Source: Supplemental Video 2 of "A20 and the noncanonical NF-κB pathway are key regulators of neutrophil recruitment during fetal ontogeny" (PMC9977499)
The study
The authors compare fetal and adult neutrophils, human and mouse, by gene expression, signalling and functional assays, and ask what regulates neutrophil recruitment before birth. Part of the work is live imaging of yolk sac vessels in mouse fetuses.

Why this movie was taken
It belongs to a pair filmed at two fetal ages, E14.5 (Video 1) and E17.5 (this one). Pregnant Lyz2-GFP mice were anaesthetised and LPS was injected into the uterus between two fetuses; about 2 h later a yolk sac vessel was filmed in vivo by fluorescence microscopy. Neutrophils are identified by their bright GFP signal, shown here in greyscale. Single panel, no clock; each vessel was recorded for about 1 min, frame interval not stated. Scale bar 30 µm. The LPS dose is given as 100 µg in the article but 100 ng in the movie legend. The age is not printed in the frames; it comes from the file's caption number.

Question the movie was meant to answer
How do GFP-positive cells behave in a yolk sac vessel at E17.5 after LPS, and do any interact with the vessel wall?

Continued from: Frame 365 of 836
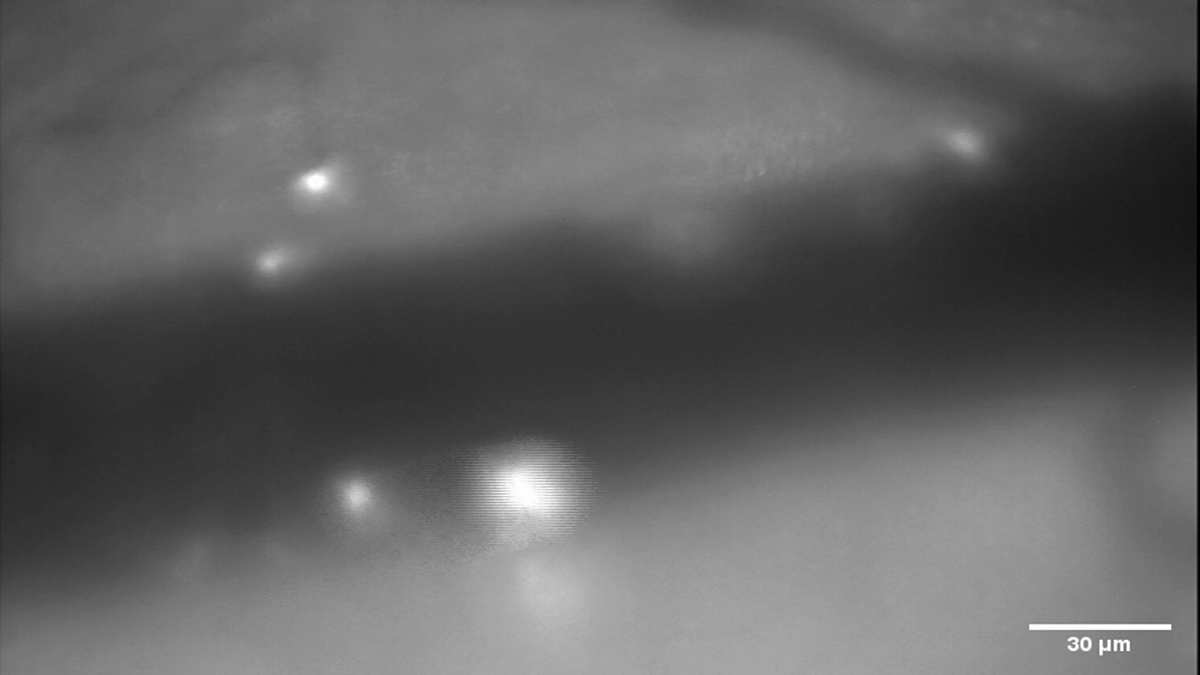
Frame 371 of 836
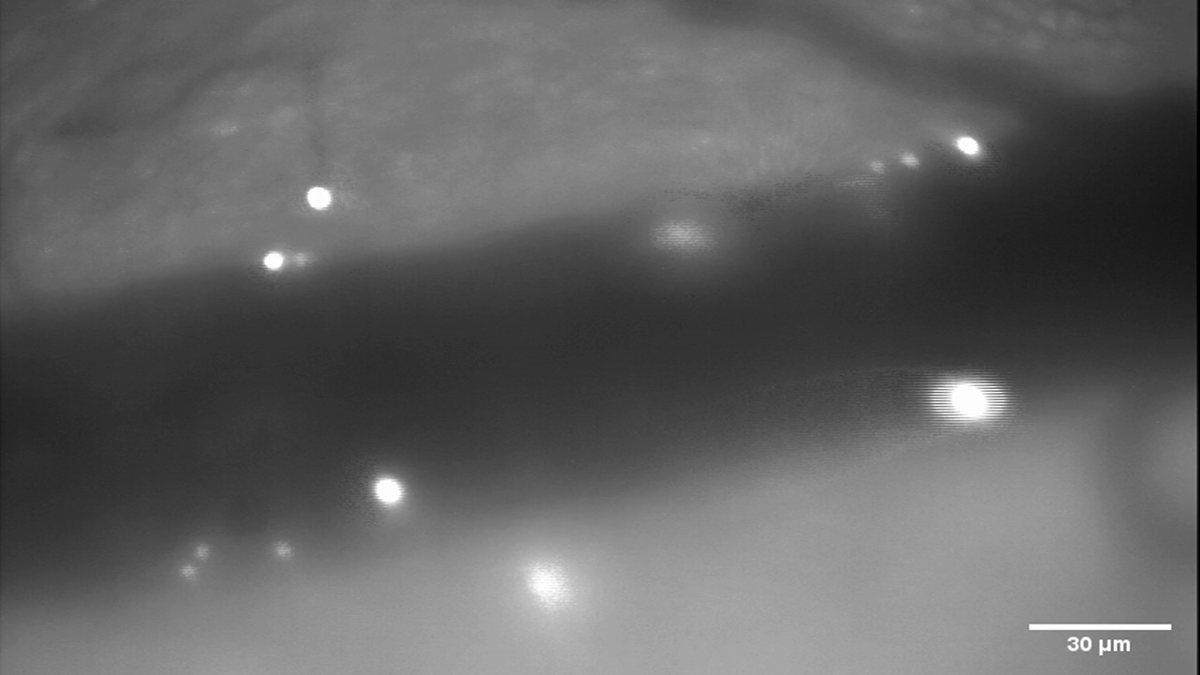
The wall slows one cell to a roll while the blood carries the larger GFP-positive object away. The compact cell at the lower wall advances about 7 µm downstream in small steps, roughly 15 µm/s if the recording spans a minute. It moves even before focus changes, while other attached cells show no such downstream travel. Selectin bonds that form at its front and break at its rear would explain this pace, and there is no evident arrest.

The object covers nearly 100 µm, averaging about 225 µm/s and speeding up in each successive step, from about 130 to above 300 µm/s. Acceleration of this kind fits release from near-wall drag or bonds into faster flow, though a heartbeat pulse could also cause it. Refocused and clear of the compact cell, its bright core is only about 9 µm across, favouring one leukocyte or a tight pair over a large cluster.

Faint spots sharpening along both margins are probably small or dim GFP-positive cells already present, not new captures.

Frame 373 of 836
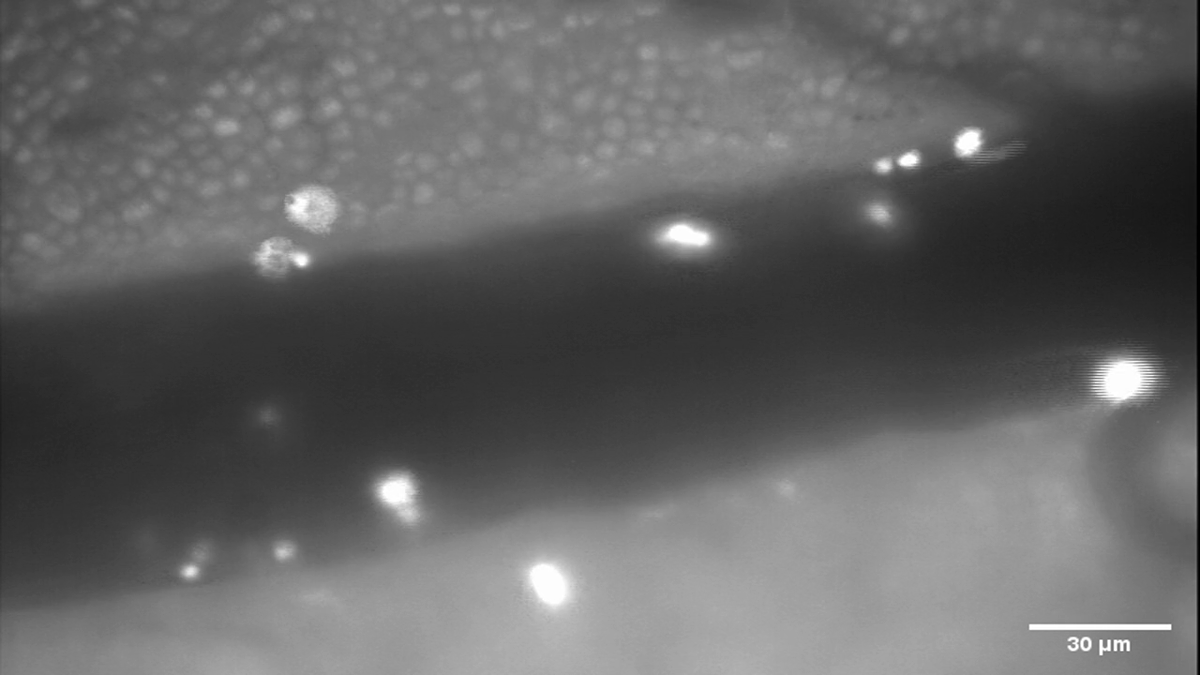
The blood keeps carrying the large GFP-positive object along the lower wall, with no braking. It gains about 33 µm, close to 230 µm/s if the recording spans a minute, near its recent average. A faint combed smear at the opposite margin also seems to advance, by about 31 µm. If that is one cell, near-wall flow could set both speeds without adhesive drag. The object moves in one step, then the whole field repeats almost unchanged, so this pause is probably a duplicated frame. That weakens my reading of earlier stop-and-go motion as selectin bonds forming and breaking.

The compact cell at the lower wall shifts about 2 µm, consistent with continued rolling. Refocusing adds a small lobe beside it at the place where the attached lower-margin cell was last seen, so the lobe is probably that cell, still holding, with the roller passing it.

The upper-margin group sharpens into an elongated form about 10 µm long, still in place; separate cell borders are not resolved here. The two upper-margin cells turn large and granular only as focus reaches the epithelium, so that texture does not identify macrophages.

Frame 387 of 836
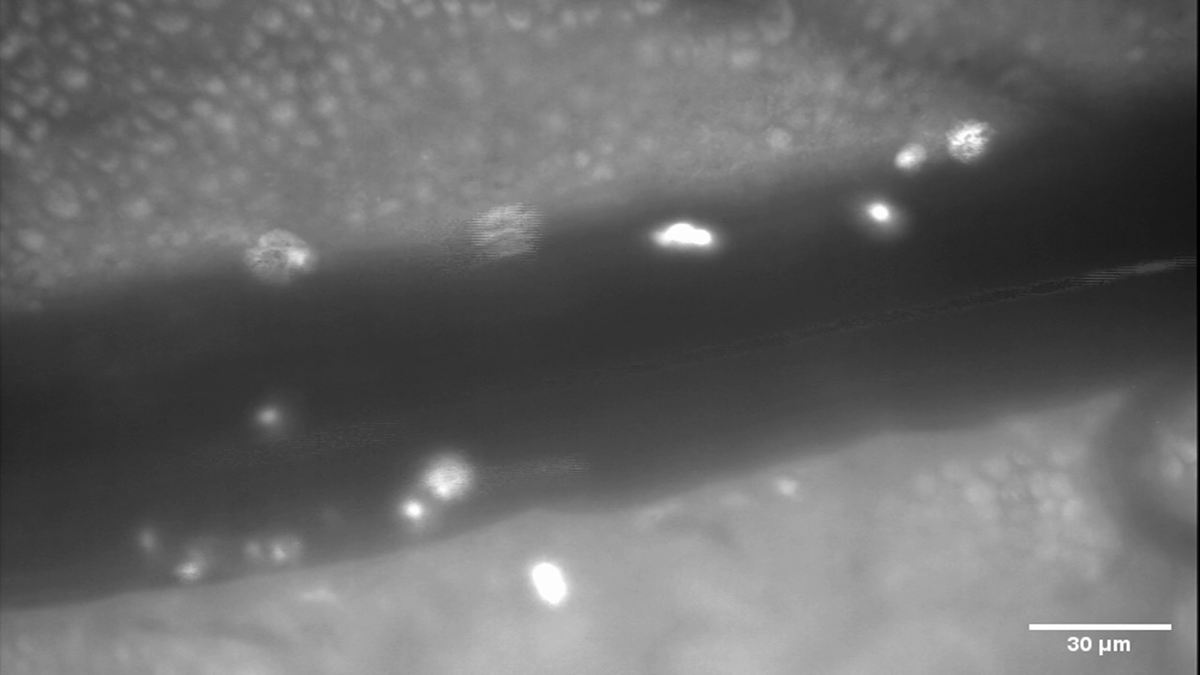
The vessel shows three regimes at once: a cell held by the wall, one rolling beside it and others in free flow. On the lower margin, the lobe noted before proves to be a separate small cell, at the site of the attached cell seen here since the start, and it stays put while the larger one travels about 11 µm downstream in even steps, roughly 11 µm/s if the recording spans a minute. Such continuous slow travel strengthens the case for rolling, probably on selectins. A mid-lumen streak, if one cell, exceeds 700 µm/s, so wall drag alone is a less likely cause of the slow pace.

The GFP-positive cell beyond the upper margin slides inward at tens of µm/s, overlaps the attached cells there for about half a second, then leaves downstream as a combed cell, reaching about 165 µm/s. That is far too fast for crawling. With its earlier drift and the dark channel behind it, the path fits a cell delivered by a small tributary and then joining faster flow. If flow converges here, this is a collecting, vein-like vessel, the usual place for leukocyte rolling. The attached cells remain, so passing contact did not dislodge them.

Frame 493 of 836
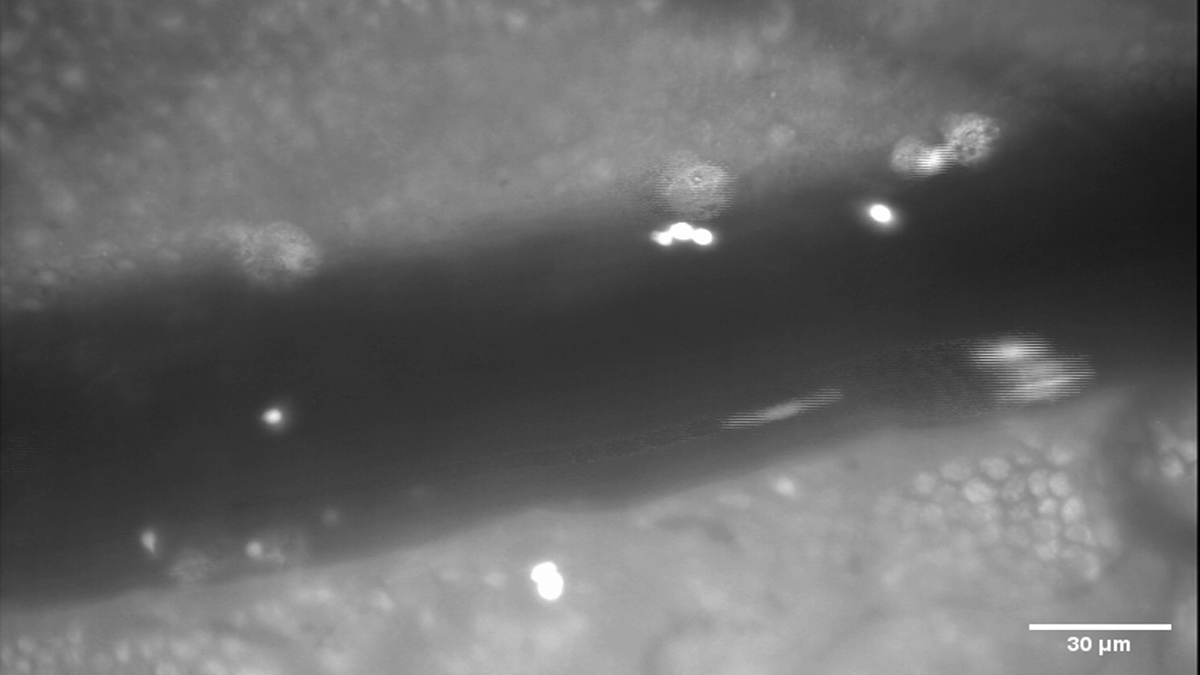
The wall loses one of its longest-held cells. The small cell on the lower margin has kept its place since the start, about 30 s if the recording spans a minute. A larger GFP-bright cell then rolls in from upstream and overlaps it, and the small cell shifts about 5 µm at that moment. It grips again for about a second, then detaches alone and is swept off at about 200 µm/s. The collision may have broken its bonds, with shear finishing the release, but one event cannot prove cause. The larger cell that had rolled beside it earlier has also accelerated away.

On the upper margin a GFP-bright cell slows beside the attached cells, leaves them, passes the three-lobed group at nearly 200 µm/s, and then brakes sharply to under 30 µm/s on reaching the granular pair farther along. A blurred cell follows more slowly.

The group's first members, its neighbour and the dim lumen cell hold position while streaks pass, now for about 35 s, and the group's newest member for about 18 s, favouring integrin-mediated arrest. Sharper focus resolves the group into three lobes over about 12 µm, probably touching leukocytes. The bright cell beyond the lower margin likewise resolves into two parts.

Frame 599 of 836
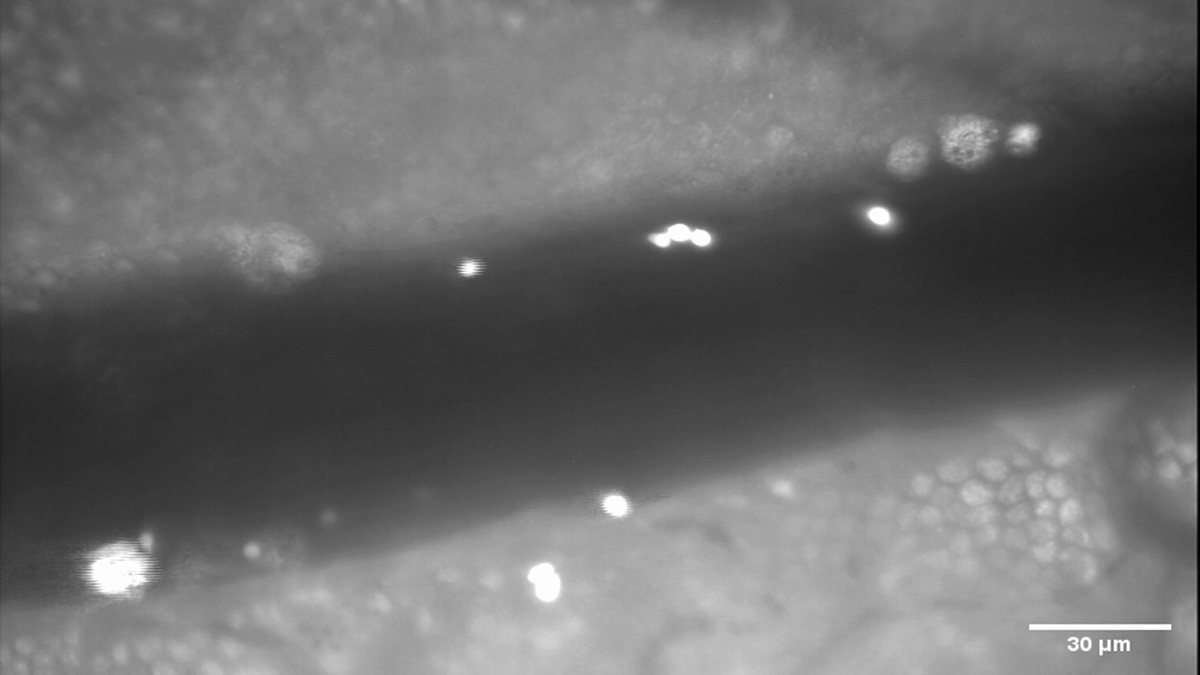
The wall takes one cell from rolling to near-arrest while it lets a long-held one go. By the paired granular cells on the upper margin, a GFP-bright cell passes between and beyond them, covering about 16 µm in the first second or so and then about 3 µm. It then creeps under 2 µm over the next 5 s, if the recording spans a minute. A blurred follower rolls over the same pair and moves on. Such braking fits selectin rolling giving way to integrin bonds, though the cell may yet release.

The lumen cell, which had held against the flow for about 35 s, does the reverse. It starts to creep, rolls unevenly at roughly 5-20 µm/s for 3 s, speeds up to about 50 µm/s and is swept away, so even a hold of this length can fail.

On the lower margin a cell covers about 105 µm in 2 s, slowing toward the end, and another has just appeared on the upper margin. The neighbour and the first cells of the upper group have held for about 40 s and the group's newest member for 25 s, so the older ones meet the usual adhesion criterion. A small teardrop-shaped cell farther upstream near the lower margin is now partly overlapped by a large bright arrival.

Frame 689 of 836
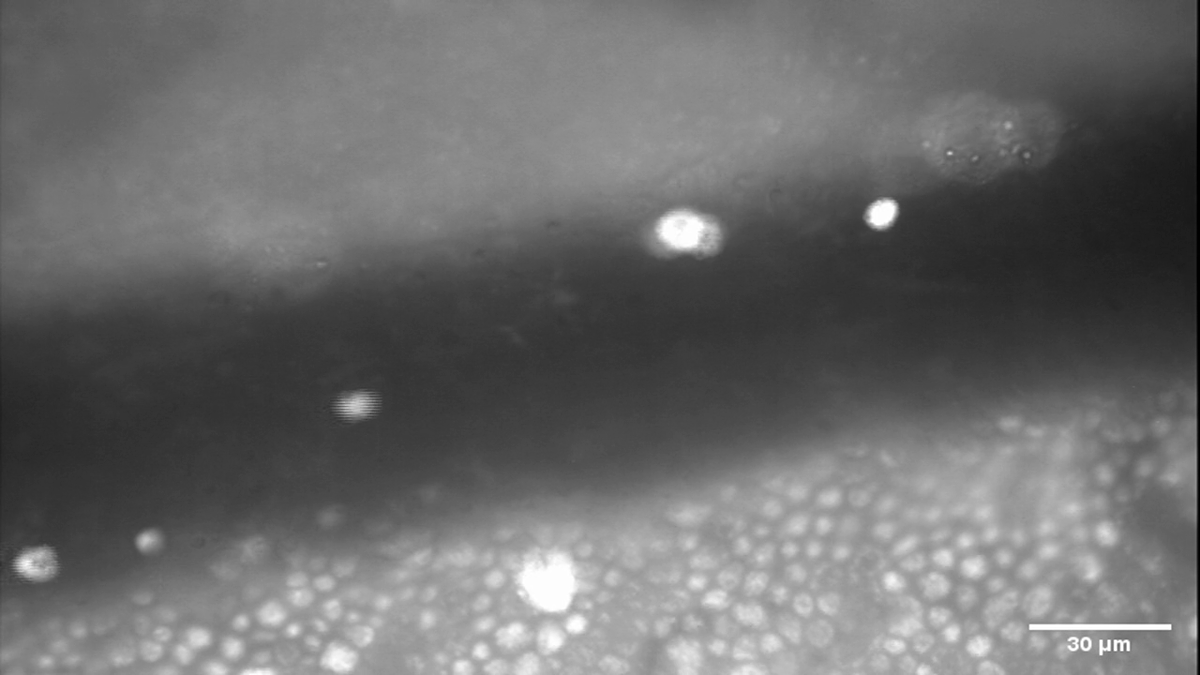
The wall slows a large GFP-bright object almost to a stop, then loses it. The object advances about 16 µm in each of two one-second steps and then about 6, if the recording spans a minute, and moves less than 1 µm for almost half a second before accelerating away at about 250 µm/s. Strengthening selectin bonds could brake it, but drag on a body this wide probably broke them. With surrounding tissue fairly sharp it spans about 12-14 µm, suggesting touching leukocytes or a larger myeloid cell, although glare exaggerates size.

The upper-margin group attracts two more cells with different outcomes. One rolls about 37 µm to it, climbs over its upstream lobe within half a second and is swept on. The other, out of focus, drifts in just beside the group, stops within about a second and stays, probably a new capture on a different depth of the wall. Contact or proximity alone therefore does not decide capture.

A cell also appears over mid-lumen, close to where the earlier lumen cell had let go, and rolls about 17 µm at roughly 11 µm/s. The near-arrested cell by the granular pair, the three-lobed group and its neighbour hold; final broadening is defocus.

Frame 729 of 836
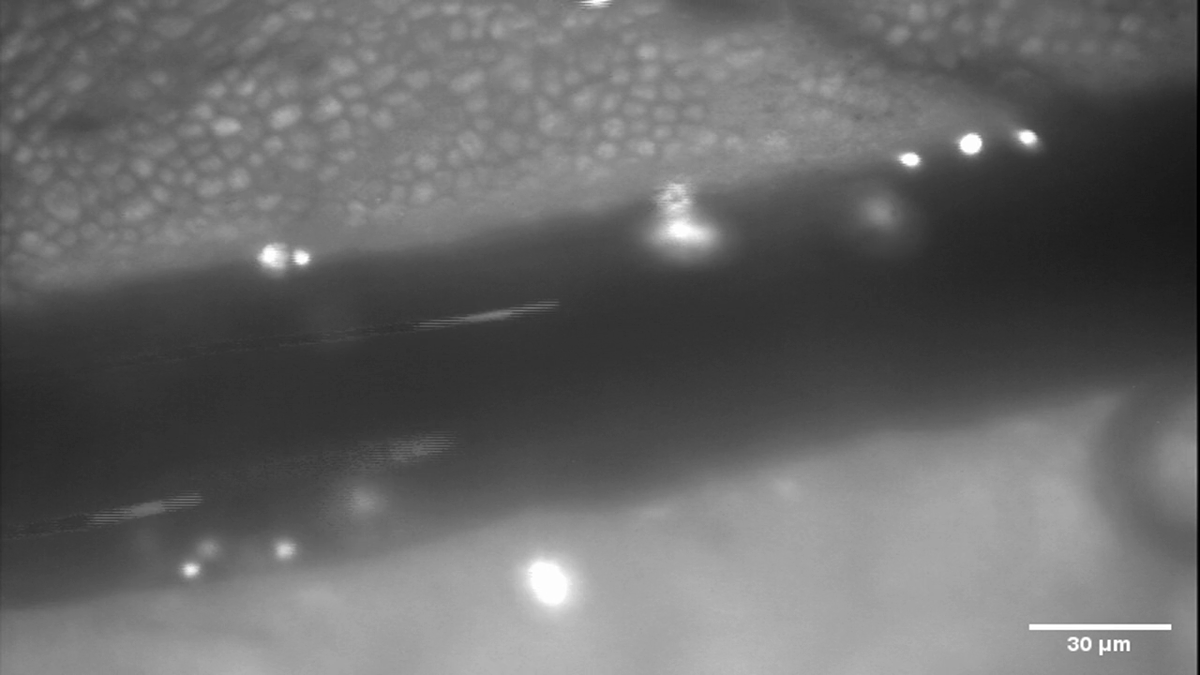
The wall catches a rolling cell for about a second, loses it, and starts to slow it again. On the lower margin a GFP-bright cell advances about 13 µm, nearly stops beside a small attached neighbour (about 3 µm in a second), then leaves at up to 85 µm/s if the recording spans a minute. It slows to about 20-25 µm/s by the end while blurring out of focus. Integrin bonds may have engaged briefly before shear broke them. The neighbour stays, so passing contact did not dislodge it.

The mid-lumen roller behaves in the same way on a larger scale. It lets go, is carried about 130 µm as a streak within half a second, then slows again to roughly 35 µm/s and rolls out of the field in sharp focus. Rolling cells can therefore detach and find a new hold downstream, as expected where the wall offers scattered patches of ligand.

Firm adhesion persists elsewhere: the first cells of the upper-margin group have held for about 50 s and its newest lobe for about 35 s, and sharp focus shows three rounded bodies, favouring touching leukocytes over one irregular cell. As focus shifts, the large granular discs on that margin shrink into compact cells, probably neutrophils already there, further weakening texture as a macrophage cue.

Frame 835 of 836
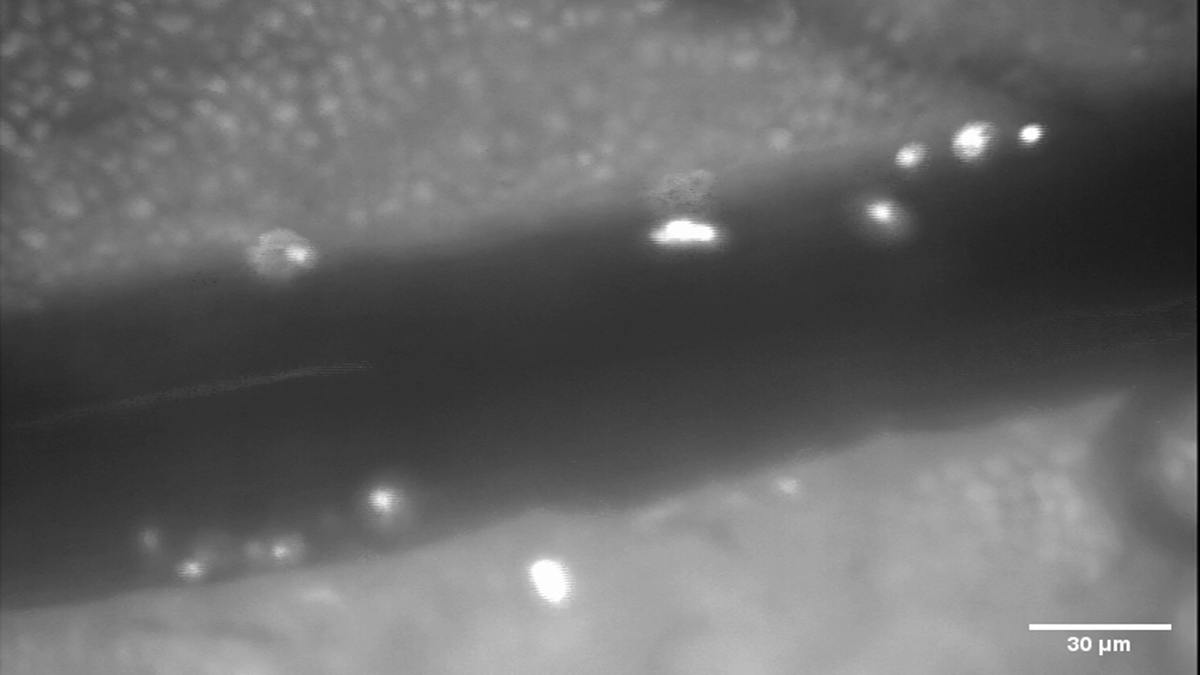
By the end of this minute the wall firmly holds a minority of cells while others still roll or pass. On the lower margin the cell that had just been released brakes to a stop within half a second and then keeps its place for about 7 s, if the timing is right, even as a large blurred object passes over it. It comes into sharper focus there, so this is a recapture rather than an old resident.

The three-lobed group's first cells have held for the whole recording, its newest lobe for over 40 s, and the cell that braked beside the granular pair for about 20 s, which favours integrin-mediated arrest. The cell that joined above the group focuses to a compact body and has stayed for about 13 s.

A GFP-bright cell also travels down a dark side channel, enters the vessel beside the granular pair, and is carried on, so a tributary drains here. On the lower margin another cell rolls about 33 µm at 15 µm/s, then breaks away at over 100 µm/s, pausing once before it leaves the field; in focus it is only about 6 µm across. No cell is seen crossing the wall. Late-gestation neutrophils here can evidently roll and probably adhere, but without an unstimulated vessel this movie cannot credit LPS.

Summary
In this E17.5 yolk sac vessel, flowing blood brings GFP-positive leukocytes to a wall that brakes some and retains a few. Times assume 836 frames span one minute; the smear of moving cells in single frames agrees to within about a third. Early on (0-13 s), cells roll along both margins and one apparently attached cell lets go. At about 17 s a cell arriving at roughly 240 µm/s runs into an attached upper-margin group, slides round it and stays; it holds for over 40 s, and the group's first members and a neighbour for nearly the whole minute. Around 26-28 s a large object accelerates past a smaller cell rolling at 11-15 µm/s. Holding can also fail late: a lower-margin cell attached for about 30 s shifts as a passing cell overlaps it and detaches a second later, and the lumen cell lets go at about 35 s, rolls for 3 s and is swept off. Other cells are gained: one brakes beside the granular upper-margin pair and holds for about 20 s, one joins the group from another depth, and one released on the lower margin is recaptured for the last 7 s. Cells also enter from two side channels, so this is probably a collecting vessel. The range fits selectin rolling that occasionally matures into integrin-mediated adhesion, although neither molecule was imaged.

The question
GFP-positive cells do interact with the wall. Some flow past (streaks, frames 267 and 493), some roll, often transiently (frames 353, 371-387, 689-729), and some keep their place (upper-margin group and neighbour, to frame 835). Holding for more than 30 s meets the usual adhesion criterion if the timing is right. No cell is seen crossing the wall, and the bright cell beyond the lower margin has no visible history.

The movie answers the question partly: interaction is clear, but focus shifts and uncertain frame timing limit counts and speeds. It cannot attribute adhesion to LPS, because surgery alone gives some rolling and adherent cells in unstimulated yolk sac vessels, more so at later ages (PMC7858264). In the companion E14.5 recording a few cells also hold and one joins them, with fewer passing cells, but one vessel per age cannot establish an age difference.

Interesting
1. The upper-margin group captures a cell directly from flow and later gains another beside it (frames 237-247 and about 630-640). Tethering by attached leukocytes, an activated endothelial patch or locally slow flow could explain it. The first capture is seen step by step; the mechanism is unknown. Blocking L-selectin or PSGL-1, and staining the endothelium for P-selectin, E-selectin and ICAM-1, would help separate these.

2. Cells brake almost to a stop and escape (frames 353, 689, 729), and two held for 30 s or more let go (frames 421-441 and 497-549), one after a collision. Integrin activation may be incomplete at this age, or shear and collisions too strong. The detachments are clear, the cause a guess. Faster imaging with measured flow, integrin-activation reporters and LFA-1 or Mac-1 blockade could test it.

3. Some unusually large GFP-bright objects travel near the wall (frames 361-373 and 599-657). They could be leukocyte clusters or larger myeloid cells, but glare and defocus inflate size, and another that looked large proved to be about 6 µm across in focus, so confidence is low. Confocal imaging with Ly6G, monocyte, platelet and nuclear labels, in vessels with and without LPS, would identify them.

